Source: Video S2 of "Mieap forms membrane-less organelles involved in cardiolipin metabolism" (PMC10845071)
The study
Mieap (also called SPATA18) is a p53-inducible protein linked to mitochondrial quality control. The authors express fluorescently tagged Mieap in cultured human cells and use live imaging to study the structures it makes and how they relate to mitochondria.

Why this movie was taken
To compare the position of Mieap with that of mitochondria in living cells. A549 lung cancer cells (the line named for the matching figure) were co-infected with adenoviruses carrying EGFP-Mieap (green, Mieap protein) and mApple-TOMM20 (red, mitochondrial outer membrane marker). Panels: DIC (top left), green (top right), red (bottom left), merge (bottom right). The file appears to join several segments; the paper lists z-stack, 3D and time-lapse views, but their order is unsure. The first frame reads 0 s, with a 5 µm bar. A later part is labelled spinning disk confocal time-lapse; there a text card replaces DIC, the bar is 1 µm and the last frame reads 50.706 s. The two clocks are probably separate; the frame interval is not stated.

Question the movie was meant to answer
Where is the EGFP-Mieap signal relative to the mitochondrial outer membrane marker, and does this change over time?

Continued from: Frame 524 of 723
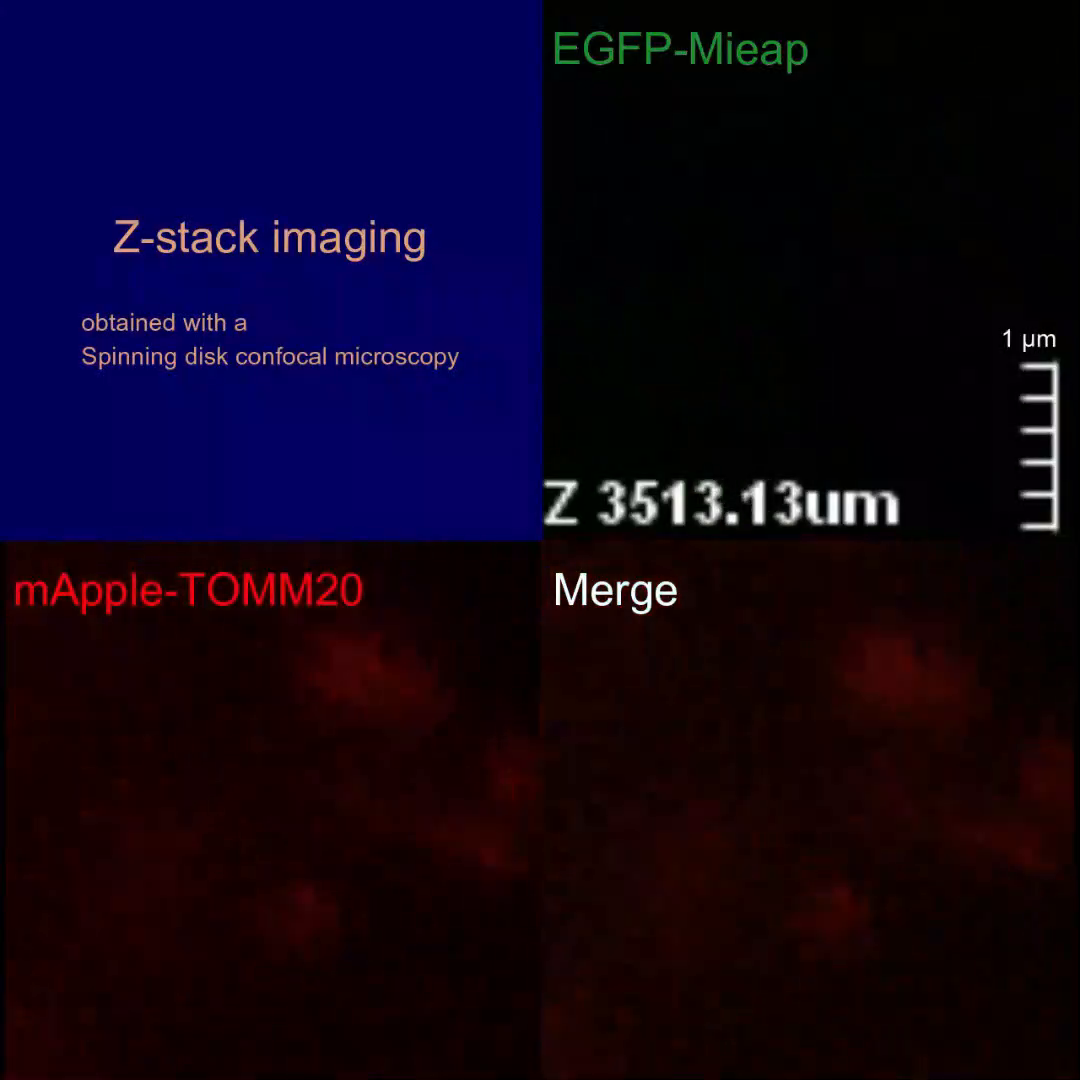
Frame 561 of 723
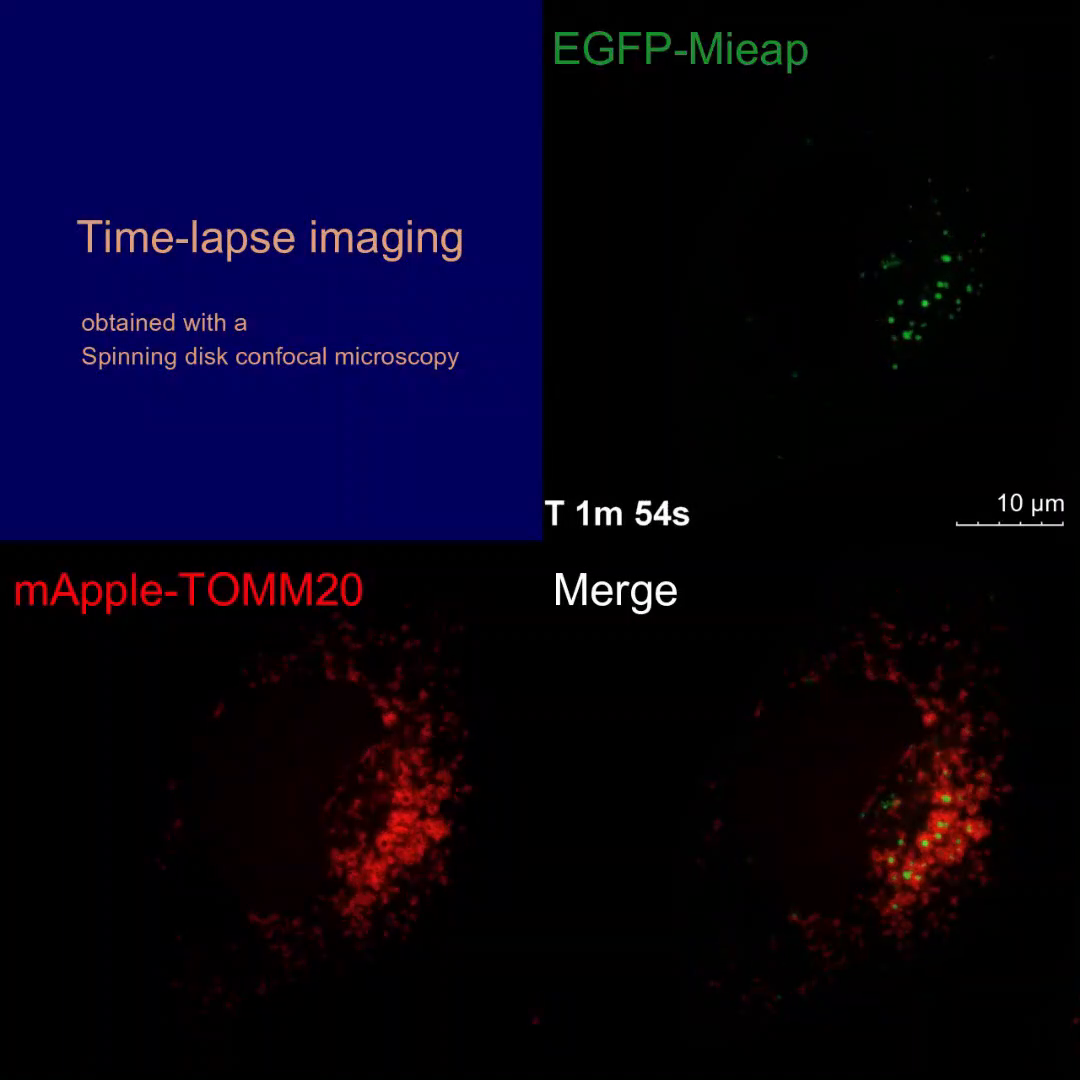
Mieap foci keep their places within the mitochondrial mass for nearly two minutes, so the association seen in still planes is stable on this time scale. This new time-lapse runs from 6 s to 1 min 54 s: the brightest foci move less than about 0.5 µm, with no clear fusion, splitting or spread into the cytosol. The mass itself also keeps its overall form, while the small mitochondria around it shift and change brightness. This agrees with the first close view, though foci bound to, enclosed by or merely wedged among slow, packed mitochondria would all behave this way.

An irregular Mieap cluster persists on the nuclear side of the mass, where TOMM20 is weak, so that arrangement is not momentary. Across the nucleus, an isolated focus fades in steps to a barely visible trace by about 1 min 12 s. Bright foci in the mass keep their brightness, so general bleaching is unlikely. A faint focus elsewhere beside the nucleus becomes visible over the same time, so a change in focal depth is the likelier cause, although dissolution cannot be excluded.

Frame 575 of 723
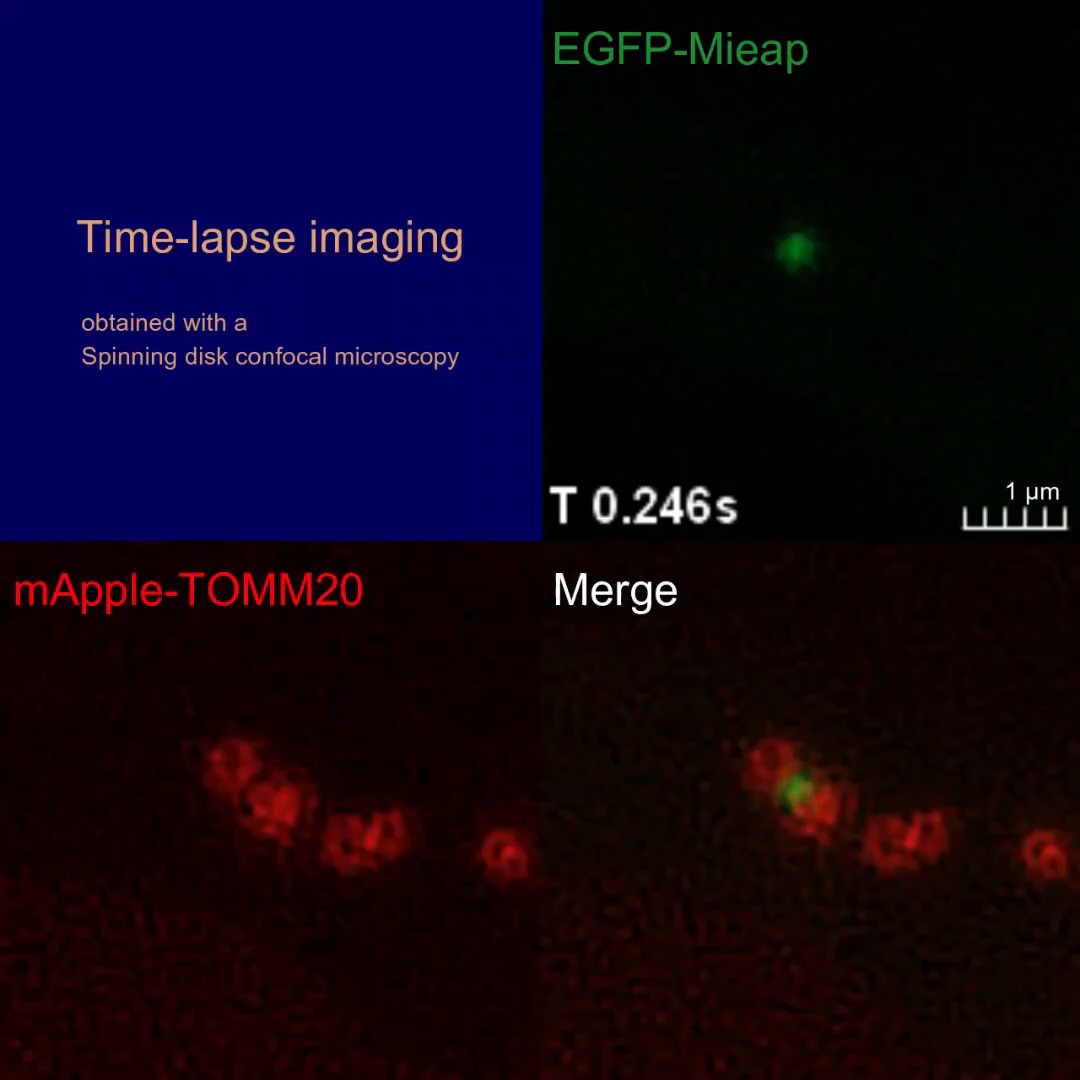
Mieap forms one compact body, about 0.3 µm across, at the junction between two rounded mitochondrial profiles. These belong to a loose row of four or five profiles, each roughly half a micrometre wide, which could be separate fragments or beads of a constricted mitochondrion. This close view starts a new clock at 0.246 s, so it gives a starting arrangement and not a change since 1 min 54 s.

Mieap overlaps the edge of one profile, partly over a small TOMM20-poor pocket, and lies off its centre. It could fill a compartment inside that mitochondrion, or be wedged between the two. The row is far less crowded than the earlier cluster, so fewer neighbours could create a false rim. The other profiles, including an isolated ring with a dim centre, carry no visible Mieap, again showing that only some mitochondria have it. If the body follows one profile as they move, attachment or enclosure becomes likelier than chance contact.

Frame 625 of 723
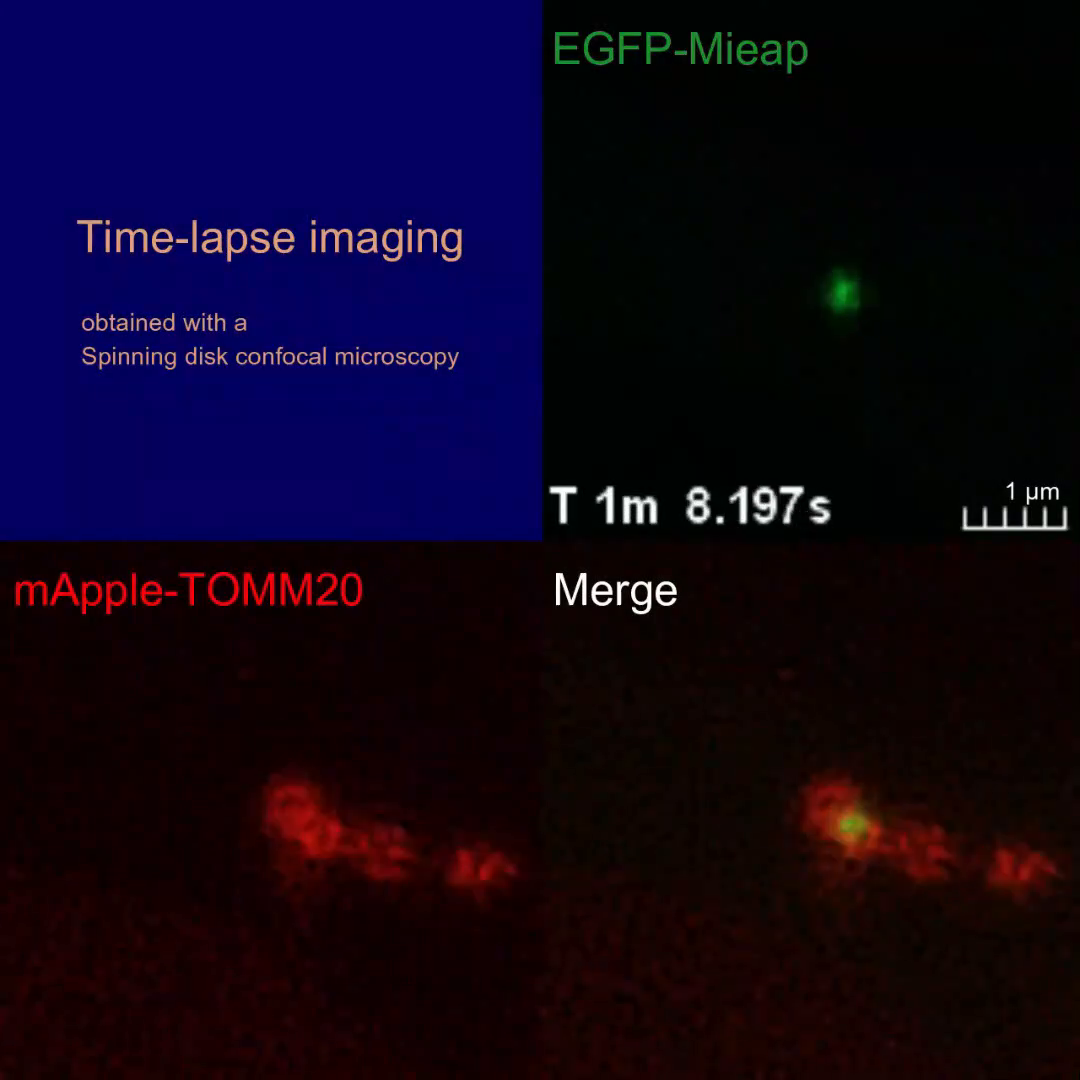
Mieap travels with its mitochondrial partners, so this is more than chance contact. Over the first 51 s the body stays compact and single. It shifts about 0.75 µm in 22 s and then moves much of the way back by 51 s, and the adjoining TOMM20 profiles follow the same reversal. The neighbouring mitochondria are less constant: small profiles approach, separate and pass in and out of view. This motion could come from cytoskeletal transport or general cytoplasmic movement. Mieap dims at 24 s and then recovers, probably through changing focus.

Early on, Mieap lies off-centre, at the join between two profiles. From about 34 to 51 s, TOMM20 surrounds it on all sides in a mass a little over 1 µm across, although TOMM20 is clearly weaker at Mieap itself only at moments, such as 40 s. With so few neighbours, that favours enclosure more than the packed cluster did. An enclosing mitochondrion may have turned, or two profiles may have closed in around Mieap.

After about 52 s the displayed TOMM20 and overlay images replay the earlier sequence while the separate Mieap image runs on, so they cannot show where Mieap then lies. Mieap alone remains one compact body to 1 min 8 s.

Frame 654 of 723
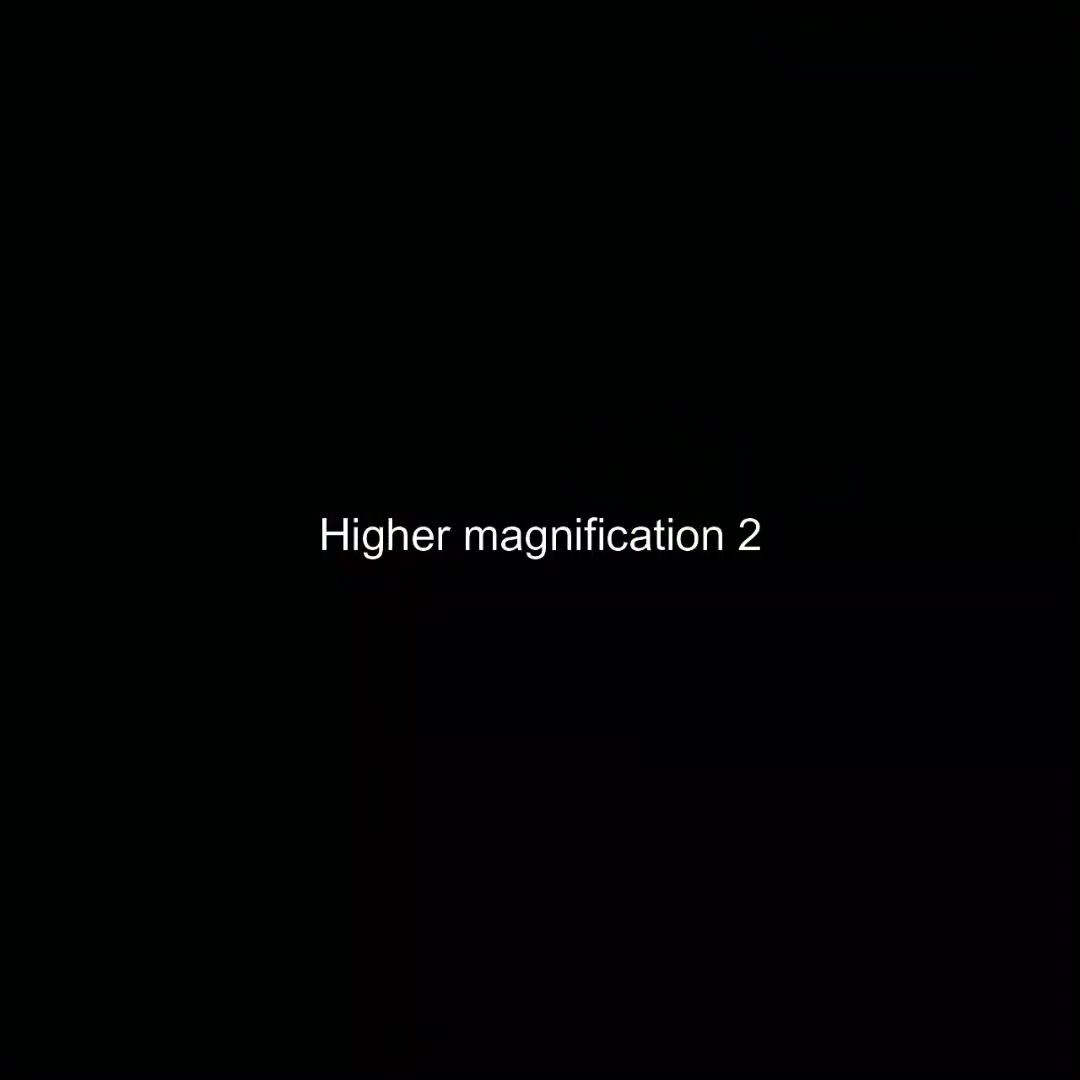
Mieap stays a single compact body of steady brightness, wandering within only about 0.3 µm from 1 min 8 s to 1 min 41 s. It shows no splitting, spreading or loss, so the deposit itself is stable well beyond the time it was seen beside its partner.

Where it lies relative to mitochondria is not known here. The TOMM20 and overlay images shown still replay the earlier sequence, roughly 16 to 50 s, while the separate Mieap image continues. The row of profiles appearing to break up, and TOMM20 appearing to gather around Mieap again near 1 min 29 s, are therefore the same events as before and not a second occurrence. They add no evidence that one enclosing mitochondrion keeps turning in view.

The joint evidence from this example thus rests on its first 51 s, when Mieap and its partner moved together and TOMM20 came to surround it. That still favours attachment or enclosure over chance contact, but does not show that the embedded arrangement recurs. The title card then ends the example, so the signals' disappearance is an edit.

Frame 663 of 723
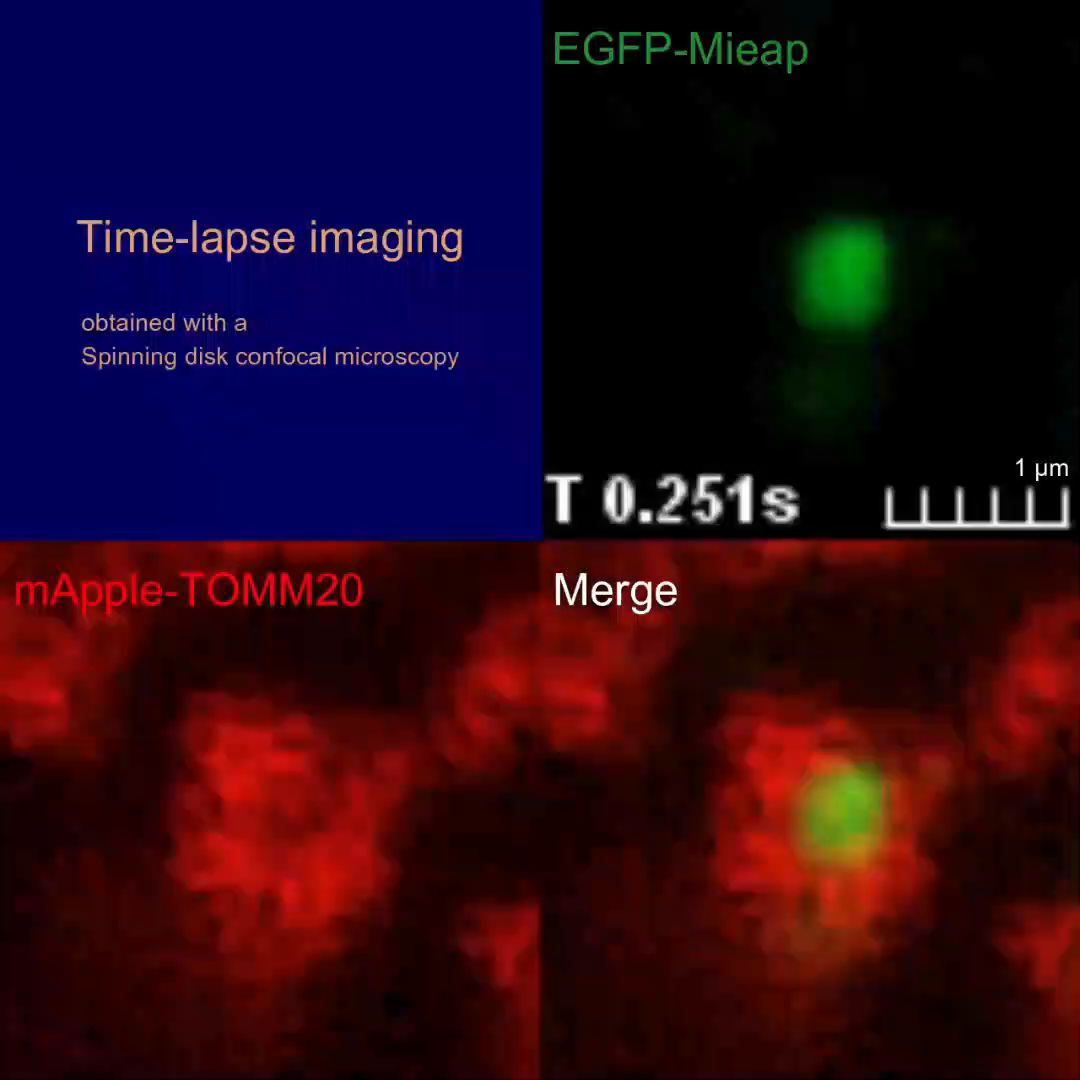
Mieap forms one compact body, about 0.5 µm across, within a mitochondrial mass roughly 1.3–1.5 µm wide. This is a new close view whose clock starts at 0.251 s, so it gives a starting arrangement and not a change since the last example.

The body lies off-centre, over a patchy area of weaker TOMM20. TOMM20 is strong on two sides of it and thinner on the others, as expected if Mieap fills a compartment near one side of a swollen mitochondrion. Several small mitochondria clumped around Mieap would look much the same. TOMM20-poor gaps separate the mass from its neighbours, so a false rim from unrelated organelles is less likely here than in the packed cluster.

A second, very faint Mieap patch sits about 0.6 µm away, at the mass's dim edge, and is probably a smaller or out-of-focus deposit. The neighbouring mitochondria show no comparable Mieap body. Whether body and mass move together is the next test.

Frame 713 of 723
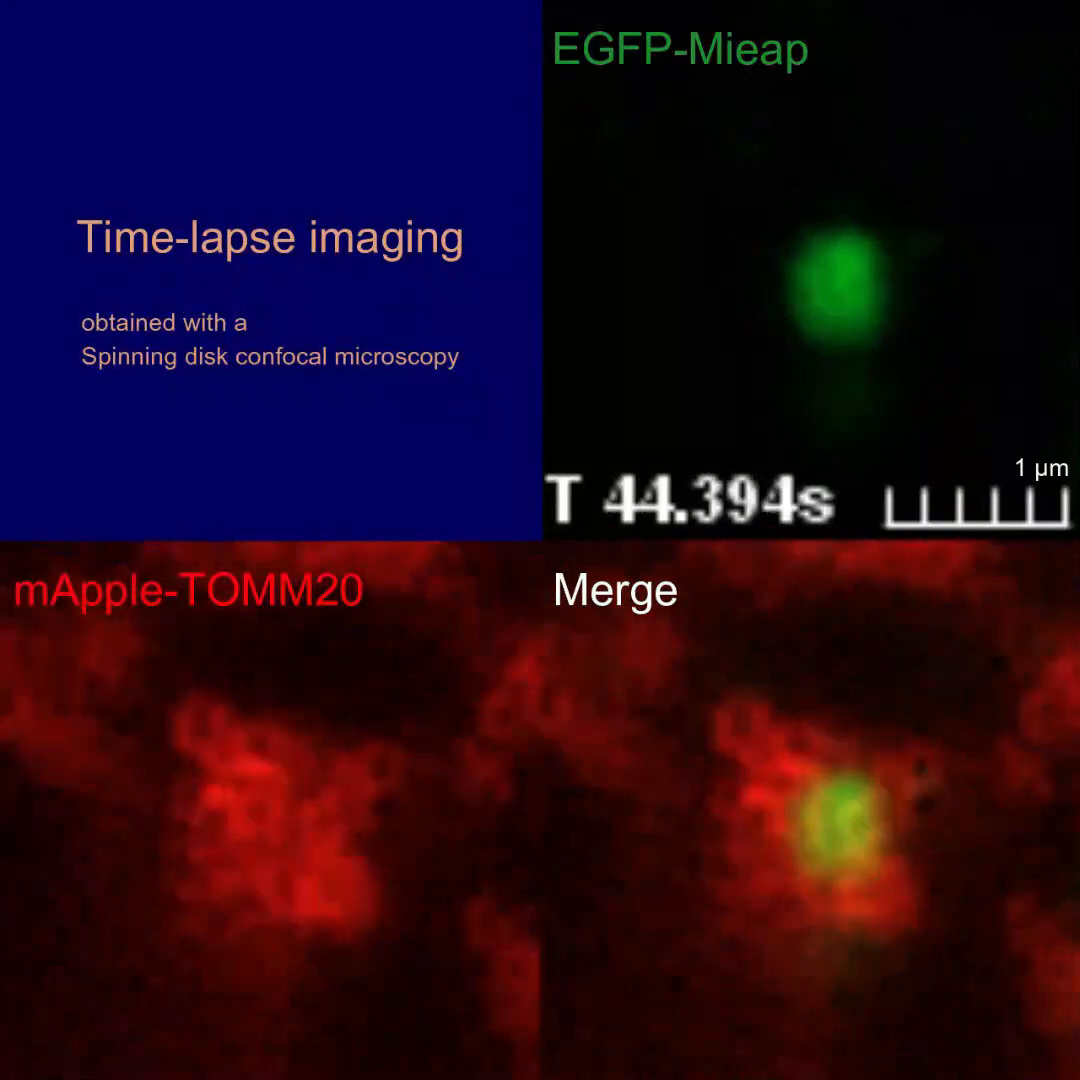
Mieap holds its place in the mitochondrial mass while the mass reshapes around it, which fits a lasting association. Over 44 s the body stays single, compact and about 0.5 µm across, and drifts only about 0.1 µm. With so little travel, the test of whether body and mass move together is weak, unlike in the previous example.

The mass narrows from a broad block to a more oblique form with a small knob at one end, and neighbouring mitochondria rearrange. TOMM20 at the body is patchy until about 30 s, when a ring-like profile shows beside it, but overlaps Mieap more evenly at 37–44 s. Membrane turning above or below the body, or a slight focus change, explains this better than new import or engulfment. TOMM20 remains thin on the outer side, so enclosure under a weakly labelled membrane and Mieap nestled against a mitochondrion both remain possible.

The second, faint Mieap patch nearly fades while the main body stays bright, probably by leaving focus.

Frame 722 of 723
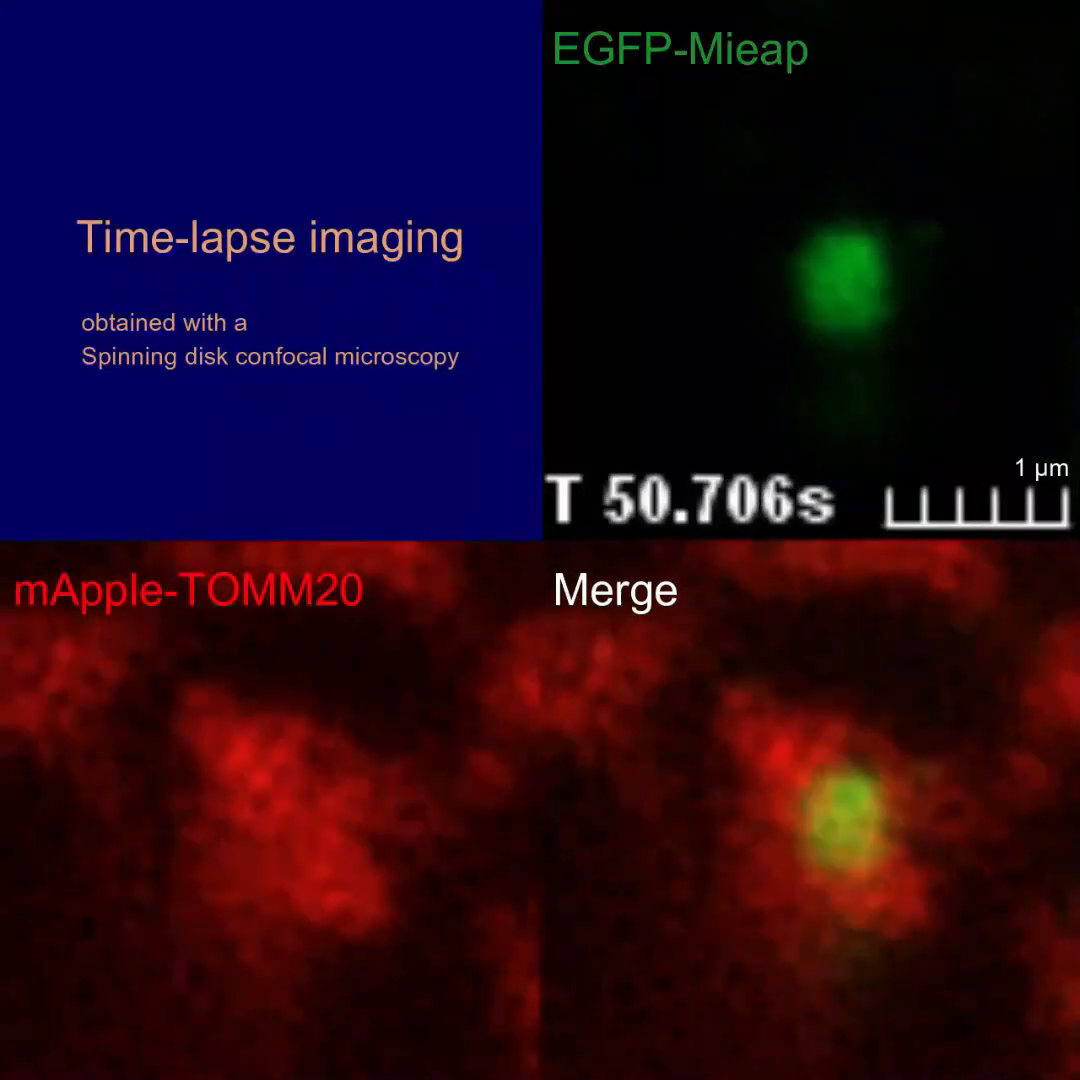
Mieap stays put at the mitochondrial mass for the last 6 s: its body remains single and about 0.5 µm across, and shifts by less than 0.1 µm. TOMM20 still overlaps it fairly evenly, stays stronger on two sides and remains thinner on the outer side. The small knob at the end of the mass blends into a smoother, oblique outline, probably through slight membrane movement or focus change, and the second Mieap patch stays barely visible. Nothing here suggests Mieap is being released, engulfed or broken down.

Across the movie, Mieap collects in compact bodies on only some mitochondria, and most foci that could be followed kept that association for tens of seconds to about two minutes. The body that travelled with its partner is the best evidence against chance contact. TOMM20 rims and cover above or below some bodies favour enclosure, but the outer membrane cannot be traced around any one. Electron microscopy or inner-compartment markers could separate enclosure from close attachment.

